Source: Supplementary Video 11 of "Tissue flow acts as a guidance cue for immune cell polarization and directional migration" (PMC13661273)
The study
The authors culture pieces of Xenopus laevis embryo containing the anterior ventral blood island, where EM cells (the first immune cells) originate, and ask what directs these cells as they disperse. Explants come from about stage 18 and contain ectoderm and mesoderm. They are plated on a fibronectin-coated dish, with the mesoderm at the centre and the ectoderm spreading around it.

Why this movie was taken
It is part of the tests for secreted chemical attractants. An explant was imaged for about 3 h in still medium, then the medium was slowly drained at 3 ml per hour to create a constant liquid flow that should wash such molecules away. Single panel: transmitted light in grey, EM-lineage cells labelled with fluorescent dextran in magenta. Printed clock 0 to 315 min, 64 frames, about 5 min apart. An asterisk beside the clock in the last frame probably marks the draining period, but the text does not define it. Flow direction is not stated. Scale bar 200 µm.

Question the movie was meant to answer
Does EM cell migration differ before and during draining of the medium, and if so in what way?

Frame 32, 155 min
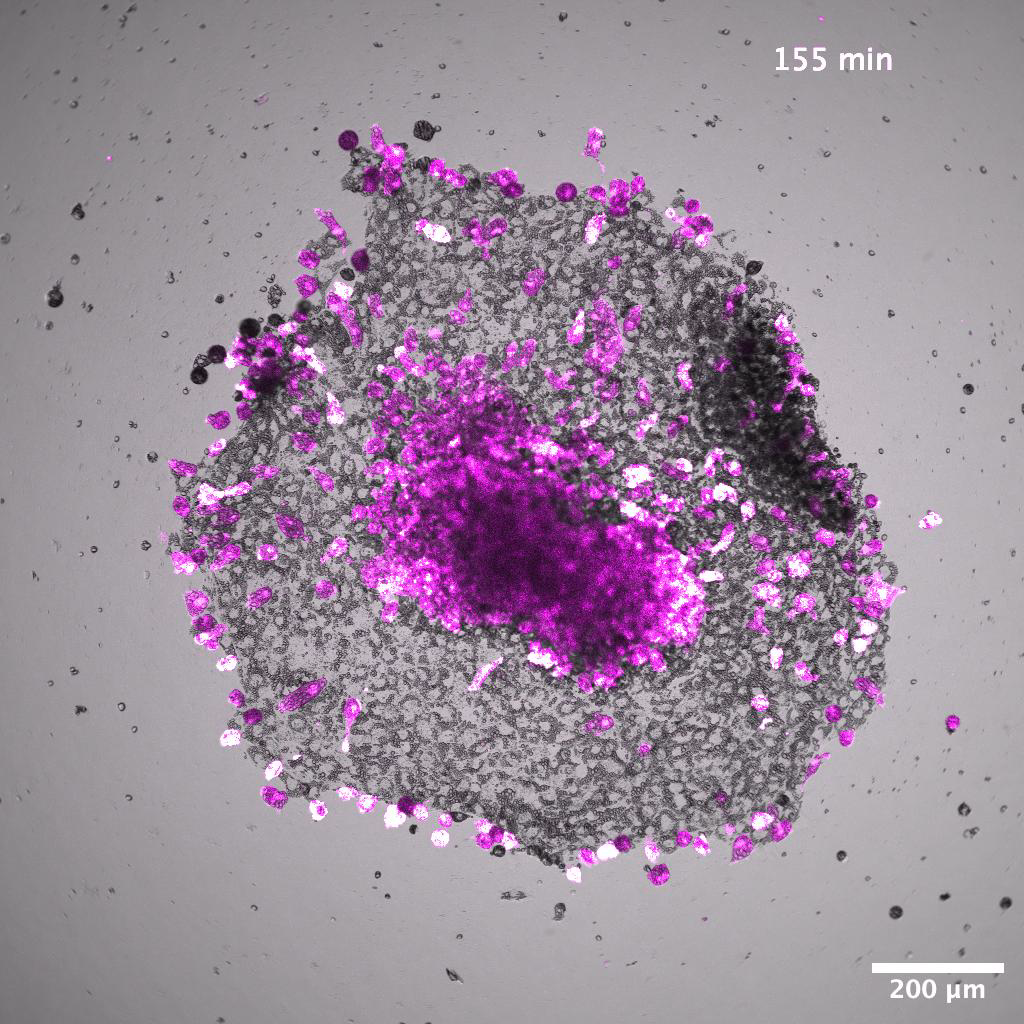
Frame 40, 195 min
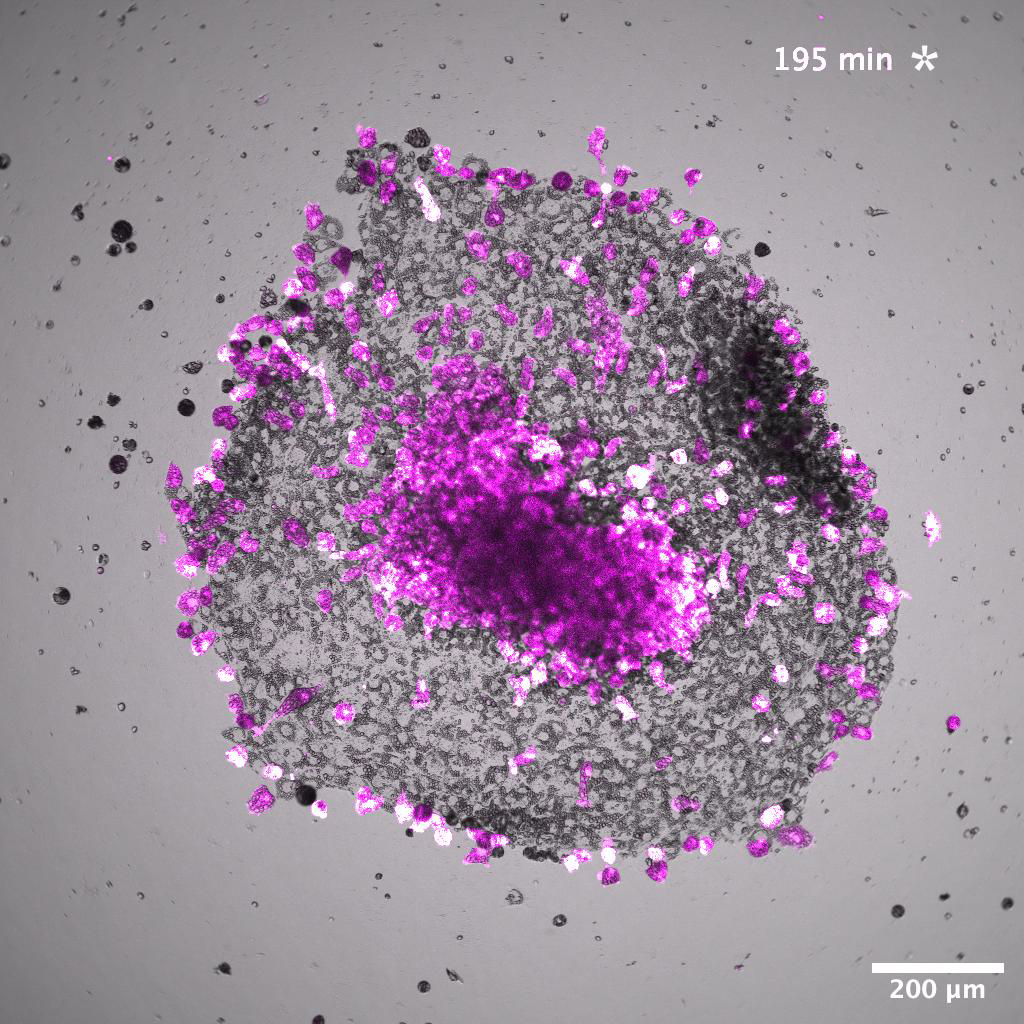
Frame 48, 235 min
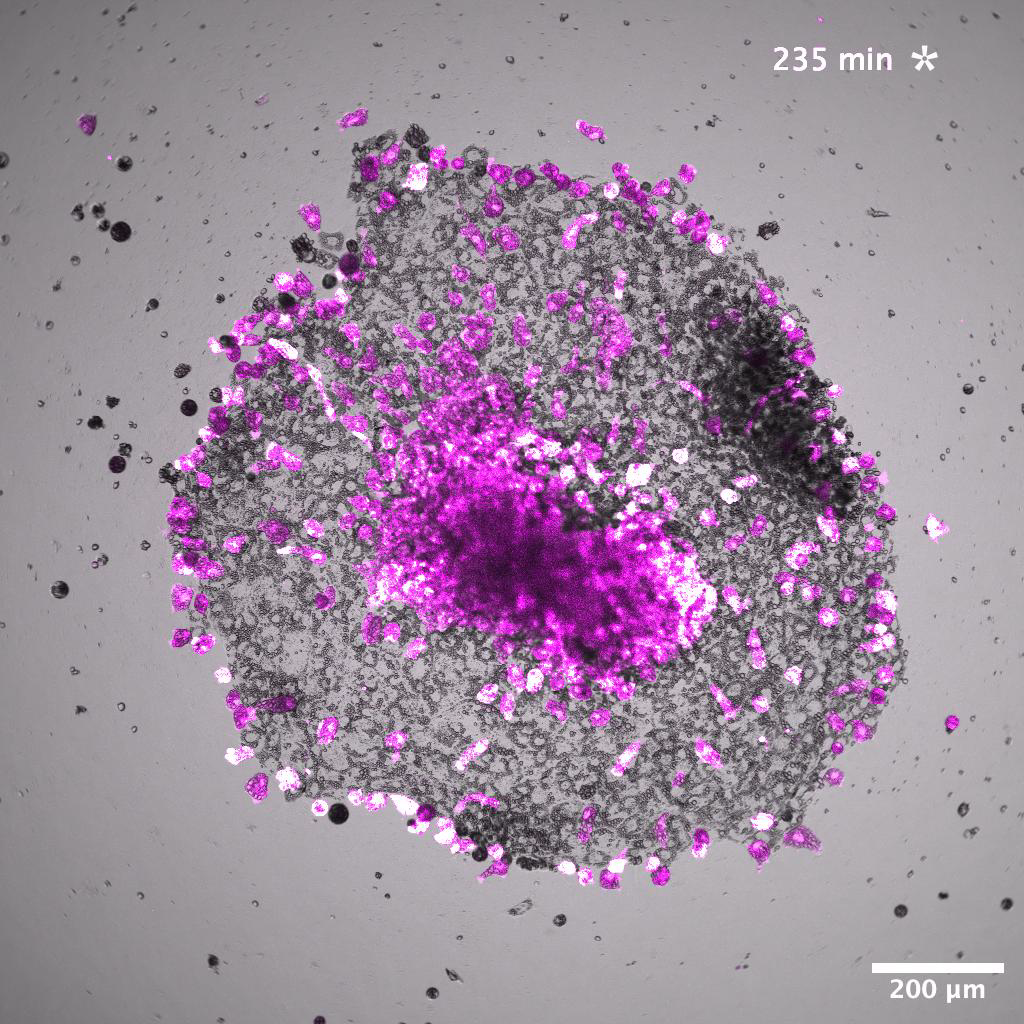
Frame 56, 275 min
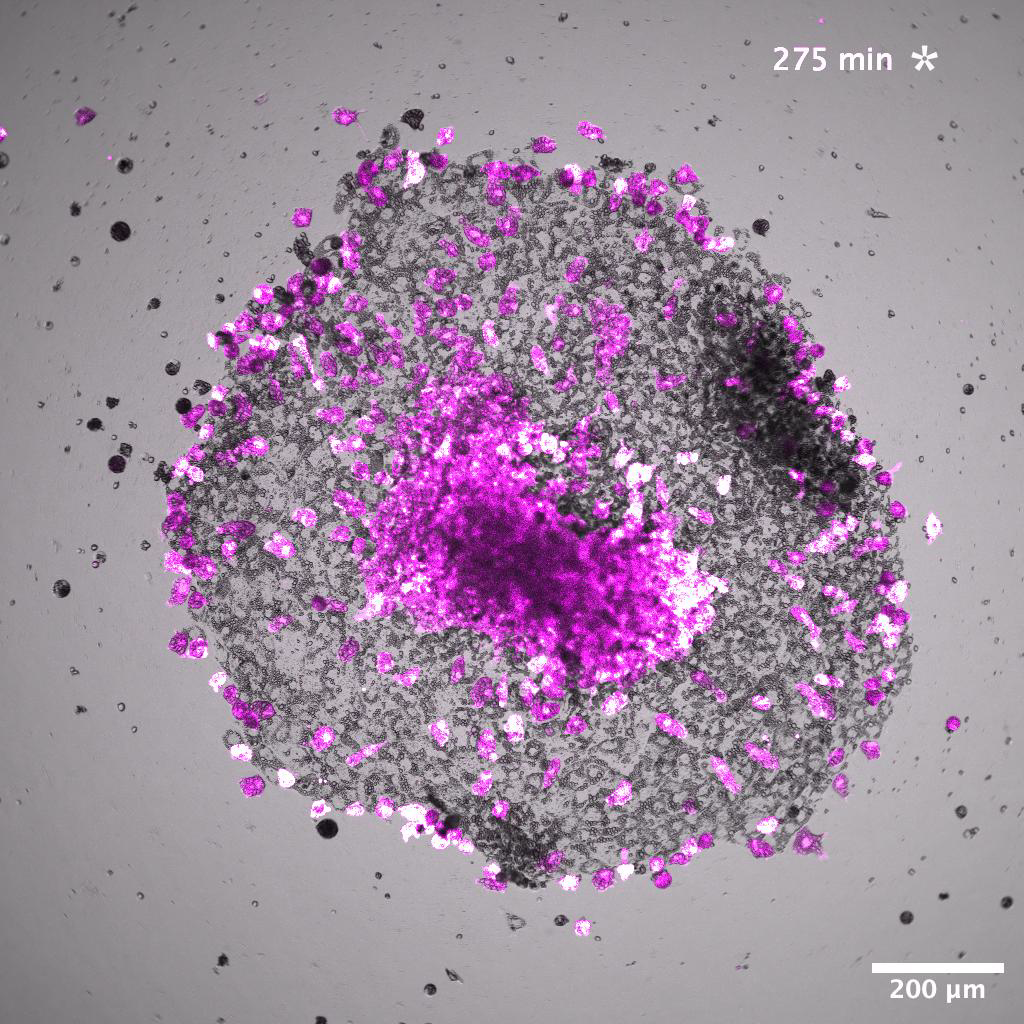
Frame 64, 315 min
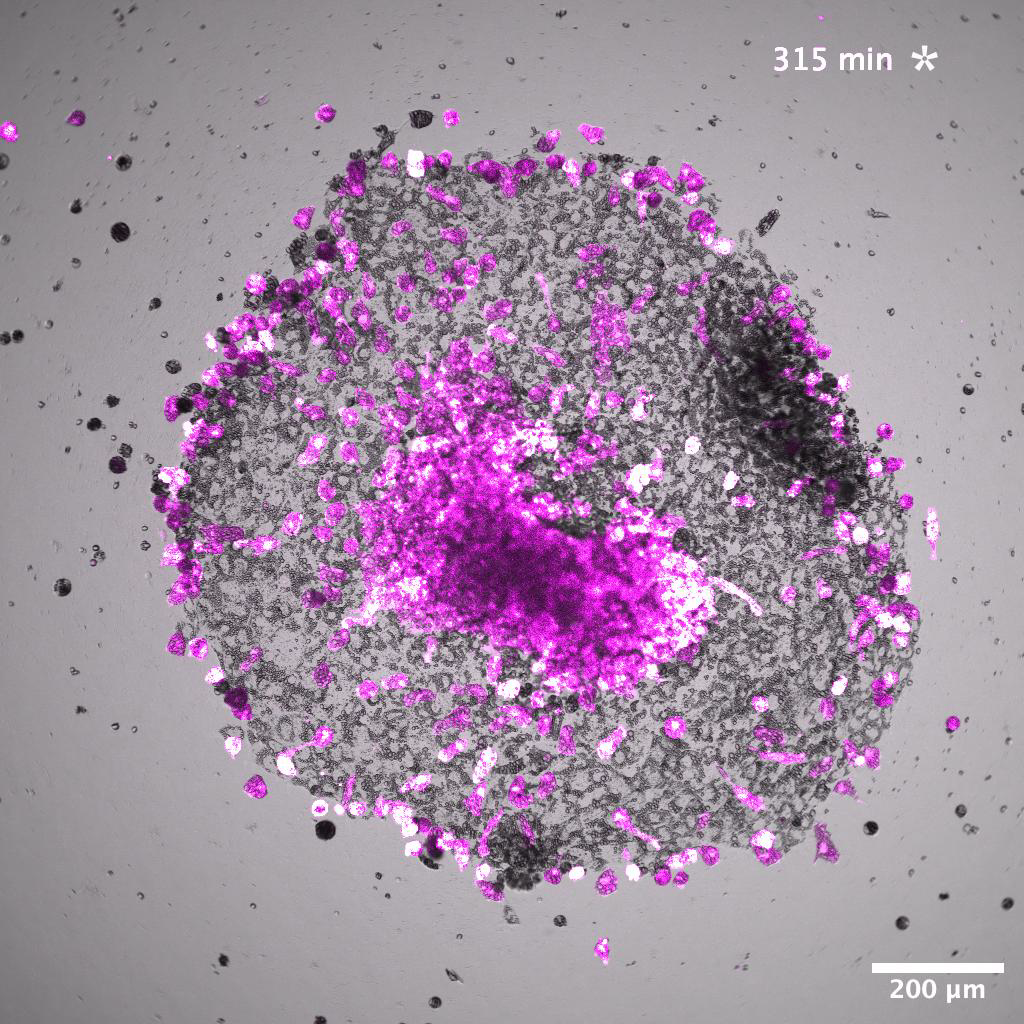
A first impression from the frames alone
The emptied flank starts refilling almost exactly when draining begins. In still medium this flank loses more than half its labelled cells and the mesoderm edge replaces almost none. From about 170 min a fast cell leaves the mesoderm here, a tight edge cluster loosens, and separate cells fill the sheet until it is well populated at 315 min. Cell speed and outward bias do not change with draining, but release from this source does. Gradual loss of adhesion could reach this edge at that time by chance. Inference: handling, shear, or washing away a factor that holds cells together could also trigger release. If so, flow would act on detachment rather than guidance, which a comparison of cell speeds would miss.

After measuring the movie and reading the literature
Empty flank refills near draining; cause untested
In one frog embryo explant, a side that had nearly emptied of early immune cells began refilling at about the time the dish was drained, but an undrained explant also released cells late into a bare side, so one movie cannot say whether draining mattered.

First, what could not be tested. There is one drained explant with one onset, and none of the five other movies I opened includes draining. Replicates, staggered onset, mock handling and an adhesion reporter are all missing, so cause is untested.

What is seen: the lower flank of this explant loses labelled myeloid cells to the margin and later refills. Automated counts fall from about 11 to 5 and climb to 25-34; area fraction goes 0.07, 0.02, 0.17. The rise breaks at about 155-180 min in most versions of the measurement. The draining mark first appears at 170 min; at 165 min the image dims and loose debris has moved, so handling is likely.

Evidence for a link to that moment is real: the near-edge count is flat at 2-3 and becomes 6 in frame 34, and sector onsets are about twice as frequent after 160 min (9 in 95 min) as before (7 in 150 min). The step partly reverses, however, and age rises with time too.

Evidence against an exclusive link: one cell separates at 105-120 min and others bud from the edge at 135-160 min, by eye, while the front creeps outward. The automated count does not register this loosening. Only 2 of 16 sector onsets lie at 155-180 min, and the right flank gained cells in still medium.

In the one undrained explant that I checked closely, the Video 13 control, cells gather at a mesoderm edge facing a bare flank, a few pioneers leave, and many follow. Late, local release therefore does not require draining. This flank was bare from the start rather than emptied, ages are not matched, and my automated count there missed visible cells, so I rely on the frames for its timing and describe the release as gradual.

I favour staggered release with a coincidental start (about 0.65). A handling jolt (about 0.20) or flow itself (about 0.08) hastening a loosening edge remains open.

The source paper, the nearest work I opened, reports that draining changed neither persistence nor speed, describes stage-dependent emergence, and leaves the departure signal undefined. I found no release count in the passages read; Extended Data Fig. 2, which shows this experiment, was unavailable. What is left is a single-explant description and a modest point: average speed and persistence do not measure release. Counting detachments per length of edge in staggered, drained and mock-handled explants would decide it.

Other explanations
1) Handling jolt releases cells from a loosening edge: about 0.20. For: moved debris and dimming at frame 34, the one-frame count step, several cells leaving in frames 33-37. Against: prior budding; the step partly reverses; only 2 of 16 sector onsets lie at 155-180 min. No mock-handled explant.
2) Steady shear or loss of a retaining factor: about 0.08. For: sustained rise and higher onset rate after 160 min. Against: several sectors fall or stay flat (0-60 deg fall), and the paper reports no change in speed or persistence, which does not test release. Shear need not act on all edges alike, so non-uniformity counts mainly against washout.
3) Measurement or display artefact accounts for the timing: about 0.04. Moving and fixed outlines and four thresholds give similar times; cells are visible leaving. Saturation rises through the movie, and frame 34 itself is dimmed.
4) Entry mainly from neighbouring flanks or margin: about 0.03; most newcomers appear to leave the lower edge, not tracked individually.

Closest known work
Nearest opened: PMC13661273, the source. Same: explant, emergence of cells from the mesodermal cluster over hours, stage-dependent emergence, and this draining test of speed and persistence. Left over: a description, in one explant, of one flank emptying and refilling near draining, with release staggered around the mesoderm.
PMC13607135, opened by keyword: the same cells leaving the aVBI in whole embryos under metabolic inhibitors; no draining in the passages read.
Not opened, search text only: PMC10670461 (fluid and bubble flow detaches cultured cancer cells; generic precedent), PMC2577655 (Rho/ROCK control of neural crest delamination; analogy only).

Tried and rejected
Automated count in Video 13 control (3 at 675 min, 12 at 695, 56 at 855) is withdrawn as timing evidence: it reads 0-3 at 575-675 min while many separate cells are visible by frames 120-130 (595-645 min), so it fails a case I can see, probably from the core mask. By eye that release is gradual, first pioneers about frames 95-105 and many by 130. The Video 13 150-180 deg dip and refill (0.077, 0.024, 0.234) uses the same kind of rough mask and was not checked by eye. Whole-field drift: none at pixel level. Hidden time gap: median nearest-neighbour displacement 33-34 is 4.26 px and 34-35 is 4.65 px, the largest of 29 but barely above the next (4.62), so no clear gap. Single hinge fits by sector scatter widely and many have wide ranges. Cell speed and outward bias before and during draining were not re-measured. Five literature searches (title and abstract only) found no report of drain-triggered myeloid release.

